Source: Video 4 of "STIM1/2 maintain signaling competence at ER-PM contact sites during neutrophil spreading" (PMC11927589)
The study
The authors ask what the ER calcium-sensor proteins Stim1 and Stim2 do in calcium signalling, actin dynamics and spreading of mouse neutrophils, using mice that lack both proteins in myeloid cells and express a genetic calcium indicator there.

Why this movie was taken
It shows cells lacking Stim1 and Stim2, to be compared with a matching movie of cells that have both. Bone marrow cells from a Cebpa-Cre; Stim1 fl/fl; Stim2 fl/fl; Salsa6f mouse were plated on poly-L-lysine, a weakly adhesive coating. Salsa6f lies in the cytosol: its GCaMP6f part (green) brightens when calcium rises, and its tdTomato part (red) is a calcium-insensitive reference; the overlay can look orange or yellow. Single panel, widefield epifluorescence, one frame per second, clock in min:s from 00:00 to 06:23. The label "Tg" (thapsigargin, a SERCA pump inhibitor) is present in the last frame; when it was added, and whether another compound came before it, is not certain. Horizontal scale bar 20 µm, vertical 8 µm.

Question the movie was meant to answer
Does cytosolic calcium change over time in these adherent cells, in which cells and when, and do the cells change shape or position?

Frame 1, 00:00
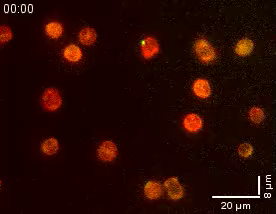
These myeloid cells from bone marrow, probably mostly neutrophils, are resting: they sit round and separate, about 7-8 µm across, and tdTomato outweighs GCaMP6f in most of them, as expected when cytosolic calcium is low. In a normal neutrophil, SERCA pumps load the ER with calcium while a slow leak lets it out. When receptors trigger IP3 release, or SERCA is blocked, the store empties; Stim1 and Stim2 sense the loss, move to ER-plasma membrane junctions and open Orai channels. That store-operated entry sustains the calcium signal, which in other work supports actin remodelling and spreading. Here both sensors are deleted, so thapsigargin would test whether emptying the store can still raise calcium, with release expected to be small and brief and little entry to follow.

The cells are not identical at rest. Several have a higher GCaMP6f share, which could mean higher baseline calcium, though the raised background near some of them suggests uneven illumination contributes. One cell carries a small GCaMP6f-bright spot at its edge, possibly a local calcium rise or an attached fragment; one frame cannot decide. No cell shows a broad lamella or a clear leading edge, fitting weak attachment to poly-L-lysine without activation.

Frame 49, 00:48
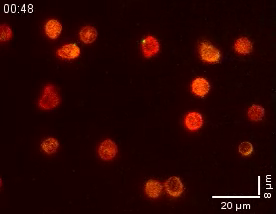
Most of these Stim1/Stim2-deficient cells keep a low, steady calcium level, and no cell shows a clear calcium rise. One cell at the upper right goes the other way: its GCaMP6f share stays high until about 00:16, then falls over the next 15-25 s while tdTomato persists. Most of the background haze had faded earlier and the neighbouring cell stays GCaMP6f-rich, so this is probably a real calcium decline. Pumps returning calcium to the ER or out of the cell could produce it, though the movie cannot show which.

A few cells change shape without a matching rise in calcium. One of the upper-left trio stretches into a teardrop, the cell below that group becomes pear-shaped, and the GCaMP6f-rich neighbour shifts slightly. Actin probably drives these changes, so some remodelling survives without the Stims, but no cell spreads broadly.

The GCaMP6f-bright edge spot has persisted for 48 s, favouring an attached fragment over a brief calcium release.

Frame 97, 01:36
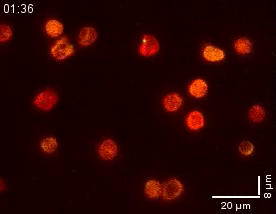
Calcium stays low and fairly steady in these Stim1/Stim2-deficient cells, even in one that makes fresh contact with the coating. That cell settles out of suspension beside the central pair: only a faint out-of-focus haze marks it at 01:04, and by 01:12 it is sharp and round. Its GCaMP6f share then stays low, so contact with poly-L-lysine triggers no obvious calcium rise. It neither spreads nor polarises over the next 24 s, suggesting passive, charge-based attachment.

Cells already attached keep remodelling. The GCaMP6f-rich cell at upper right creeps about 1.5 µm toward its neighbour, while the teardrop cell in the upper-left trio becomes broader and lobed. Dark patches open in its cytosolic signal from about 01:12, probably a segmented nucleus, which Salsa6f does not enter in other work (PMC5747524), though vacuoles are possible. As it does so, its GCaMP6f share falls by roughly a third, mostly between 01:00 and 01:28. tdTomato thins as well, so flattening may account for part of this, and a true calcium decline for the rest. Neither change follows a calcium rise, so resting calcium probably suffices for this limited actin activity.

The edge spot stays put while its cell bulges beneath it, further favouring a stuck fragment.

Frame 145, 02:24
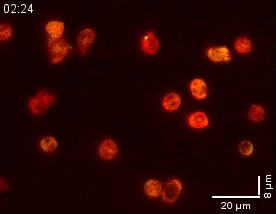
Shape change is spreading to more of these Stim1/Stim2-deficient cells, still without a clear calcium rise, so remodelling here does not seem to need a large calcium signal. The upper cell of the central trio stays round until about 02:00, pushes out a small point by 02:16 and is oval by 02:24, while the cell below it widens; in both, the GCaMP6f share barely changes. Local actin assembly or cortical contraction probably drives this.

The GCaMP6f-rich cell becomes lobed and creeps nearly 3 µm further toward its neighbour, and the left-hand cell lengthens and shifts about 2 µm. Both are slow compared with crawling neutrophils in other work, and neither forms a broad lamella.

In the upper-left trio, the right-hand cell stretches from round to oval and the top cell comes into contact with the lobed one. The lobed cell extends downward as its dark patches fade, which fits a nucleus turning or shifting; its GCaMP6f share wavers but ends little changed. The bright spot moves upward with its reshaping cell, so it is carried by the cell, either on its surface or inside.

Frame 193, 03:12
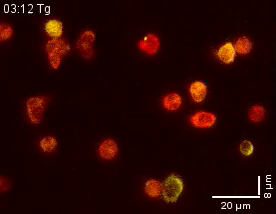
Thapsigargin now reaches the cells, and within seconds calcium rises in a subset of them despite the loss of Stim1 and Stim2. The Tg label appears at 03:00. The left-hand cell, long one of the lowest in GCaMP6f share, answers first: it flares from 03:03, peaks by 03:06 and is more than half recovered by 03:12. By then GCaMP6f share has about doubled in the top cell of the upper-left trio, has jumped in the right-hand cell of the bottom pair and the small cell at lower right, and has risen more modestly in the creeping GCaMP6f-rich cell and the upper central cell. With SERCA blocked, calcium leaking from the ER is no longer pumped back, so store release is the likely source; Stim-independent entry is not excluded. Most others barely respond yet, perhaps because store content, leak rate or drug arrival differs. A focus disturbance from 03:00 to about 03:05 makes shape changes then unreliable.

Before the drug, the GCaMP6f-rich cell drew in a tapered rear and crept up to its neighbour, behaving like a weakly polarised crawling cell. The upper central cell's point, extended until 02:56, is gone by 03:12, while the cell below has lengthened without a clear calcium rise.

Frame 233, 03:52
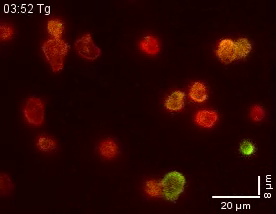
Thapsigargin continues to raise calcium in individual Stim1/Stim2-deficient cells at different times, and most of these rises soon fade. The left-hand cell is back to its low level by about 03:24. The right-hand cell of the bottom pair peaks around 03:25-03:30, then declines but stays elevated. The left cell of the central trio starts later, peaks near 03:39 and is clearly falling by 03:52, while the top cell of the upper-left trio has lost half of its rise by about 03:24. The faster of these rises stay above half height for only about 10-15 s. This pattern fits a finite ER store leaking out, with plasma-membrane pumps probably clearing the calcium and little store-operated entry replacing it.

Two cells differ: the small lower-right cell climbs to a peak near 03:40 and stays high, and the creeping cell's neighbour rises slowly. Stim-independent entry, slow clearance or, in the small cell, membrane damage could explain this. Several cells still show no rise.

The lobed upper-left cell widens, and its right-hand neighbour becomes curved and now covers about twice the area it did at 00:48, both without a calcium rise, so limited remodelling and flattening still need no large transient. The edge spot fades by 03:25, through loss, focus change or dimming.

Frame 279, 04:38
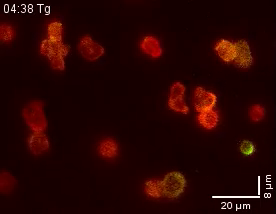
Thapsigargin's calcium rises are proving transient in almost every responding Stim1/Stim2-deficient cell, as expected if a finite store empties with little entry to replace it. The creeping cell's neighbour, which had been rising slowly, now fires a delayed transient: its GCaMP6f share jumps from about 03:56, peaks near 04:04 and falls past half by about 04:30, but is still clearly elevated at 04:38. The right-hand bottom cell keeps declining, and even the small lower-right cell dims while its tdTomato holds nearly steady, which weakens the case for unchecked calcium entry there.

Remodelling continues at low calcium. The left cell of the central trio bends, elongates and extends a small foot after its transient fades, and is left clearly larger in outline than before the drug. The upper cell broadens and moves down to touch the lower one without a large rise. At left the small cell enlarges while the larger cell above it extends down until the two meet. Residual actin activity probably drives this; thapsigargin may promote it, but reshaping began before the drug.

The edge spot is visible again from about 04:04, though dimmer, so it had not been lost; its cell is starting to lengthen.

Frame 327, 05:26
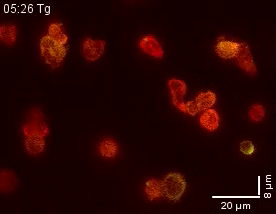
Thapsigargin is still setting off new calcium rises about two minutes after the label appeared, now in the lobed cell of the upper-left trio, which had shown no earlier rise. Its GCaMP6f share climbs from about 04:46, is highest near 05:02 and has lost roughly half of the rise by 05:26. Its store probably leaked more slowly, although Stim-independent entry could also contribute. The creeping cell's neighbour finishes its decline between about 04:46 and 05:10, and as calcium falls it stretches into a taper pointing away from its partner.

The upper central cell sends a blunt protrusion toward its neighbour's foot, meets it by about 05:10 and becomes constricted into two lobes, with only a modest GCaMP6f increase. Local actin assembly and cortical squeezing probably drive this. At left, the larger cell slides down and comes to overlap the small one, and the cell with the edge spot lengthens steadily without any calcium rise. The small lower-right cell keeps dimming while tdTomato holds, further arguing against sustained entry. Stim loss therefore leaves shape change and contact possible, but no cell spreads into a broad lamella.

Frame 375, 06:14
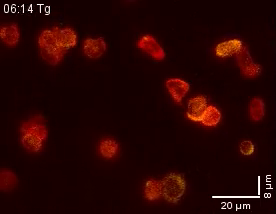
The last large thapsigargin transient is now ending, so these Stim1/Stim2-deficient cells still show no sustained store-operated entry. In the upper-left trio, the lobed cell's GCaMP6f share falls to near its earlier level by about 05:58. The small lower-right cell's GCaMP6f share drops close to its pre-drug value at steady tdTomato; indicator leakage alone should dim both, so calcium clearance is more likely. The right-hand bottom cell remains slightly elevated, and no cell starts a clear new large rise.

Motility continues as calcium falls. The top cell of the upper-left trio pours its body down along the right flank of the lobed cell, shifting by about 6-7 µm without a calcium transient. The left central cell withdraws its foot from about 05:42 and becomes a short-tailed wedge. Its neighbour's constriction disappears as the rear body moves into the front lobe, probably through cortical contraction. A bright crescent then forms where that cell meets the lower one: probably a thicker rim or overlapping cytoplasm, but its GCaMP6f share exceeds the cell body's, so a small local calcium rise is possible. The creeping cell narrows into a bar, while its partner's far end swells and moves away. The right-edge cell, round until now, lengthens. None spreads broadly.

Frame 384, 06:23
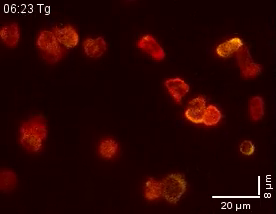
More than three minutes after the Tg label appeared, these Stim1/Stim2-deficient cells remain near their post-transient calcium levels, and none starts a new large rise. The small lower-right cell is now almost back to its pre-drug GCaMP6f share; only the right-hand bottom cell clearly keeps a raised share, at a low level. The creeping cell's end beside its partner brightens from about 06:20 while its other end does not; tdTomato rises there too but less, so gathering cytoplasm with a small local calcium rise is possible, not established.

Remodelling continues without a matching transient. The upper central cell's crescent thickens into a rounded lobe while the body behind it shrinks and a waist returns. This favours the cell's own extension filling with cytoplasm, probably through cortical contraction, over simple overlap. In the upper-left trio, the former top cell, now lying at the lobed cell's side, rounds up and a cleft opens between them.

Overall, thapsigargin causes asynchronous, mostly transient rises, consistent with store release and weak sustained entry. In the matching movie of cells with both Stims, several cells oscillate strongly before the drug and most are still raised at 06:00. That contrast supports Stim loss as the cause, though it rests on one movie of each kind.

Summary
In neutrophils, ER calcium loss normally makes Stim1 and Stim2 open Orai channels, so store-operated entry prolongs the calcium signal (PMC6046061). These myeloid cells lack both sensors. For the three minutes before the drug they are quiet: no cell shows a clear calcium rise, and one cell's GCaMP6f share falls from about 00:16. A cell that settles at about 01:12 shows no calcium rise, while several others stretch, become lobed or creep.

The Tg label appears at 03:00. The left-hand cell flares at once, peaking by 03:06, and several more have risen by 03:12. Others peak at about 03:39, 04:04 and 05:02, so about ten of 18 cells respond. Most rises fade, the fast ones within 10-15 s at half height and the slower ones over 35-80 s. This fits thapsigargin blocking SERCA, so that a finite store leaks out, pumps probably clear the calcium and little entry replaces it. One cell remains slightly elevated at 06:23, and about eight never clearly respond.

Remodelling runs throughout: cells extend and withdraw feet, constrict, touch and slide along neighbours, probably through actin and cortical contraction. A few flatten to nearly twice their earlier area, but none spreads into a broad lamella.

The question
Yes, cytosolic calcium changes, but mainly in a subset of cells after thapsigargin. At 03:52 the right-hand bottom cell and small lower-right cell have a high GCaMP6f share against 01:36. By 05:26 the lobed upper-left cell has risen while those two have fallen, and by 06:23 it has recovered. Cells also change shape and position: the creeping cell reaches its neighbour at about 03:00, the central cells elongate and touch by 05:26, and the top upper-left cell moves to the lobed cell's side by 06:14.

In the matching movie of cells with both Stims (Video 3), five of nine tracked cells show repeated strong calcium oscillations before the drug, and six are still raised at the end, three minutes after it. The contrast supports a Stim-dependent source for both the resting oscillations and the sustained phase. It rests on one movie of each kind. The overlays are scaled differently, so only the time courses compare, not absolute levels.

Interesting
First, cells respond to one drug exposure up to about two minutes apart. Store content, leak rate or drug uptake may differ. I am confident of the timing, not the cause. An ER calcium sensor imaged alongside Salsa6f, with thapsigargin in calcium-free medium, would separate release from entry.

Second, largely separate cells make several contacts by 06:23, including the creeping, central and left-hand pairs. They may attract each other, perhaps through leukotriene B4, or meet by chance. Confidence in attraction is low. Tracking many cells against randomised paths, with and without a receptor blocker, would test it.

Third, the right-hand bottom cell and small lower-right cell make the largest and slowest-clearing early rises while barely moving; the small one is nearly recovered by 06:14, the other still slightly raised. Both look rim-bright from the start, so they may be another cell type or state, have more store or slower pumps, or admit some calcium without Stims. The slow recovery is fairly certain, its cause is not. Removing external calcium, adding a viability dye and staining for Ly6G would distinguish these.

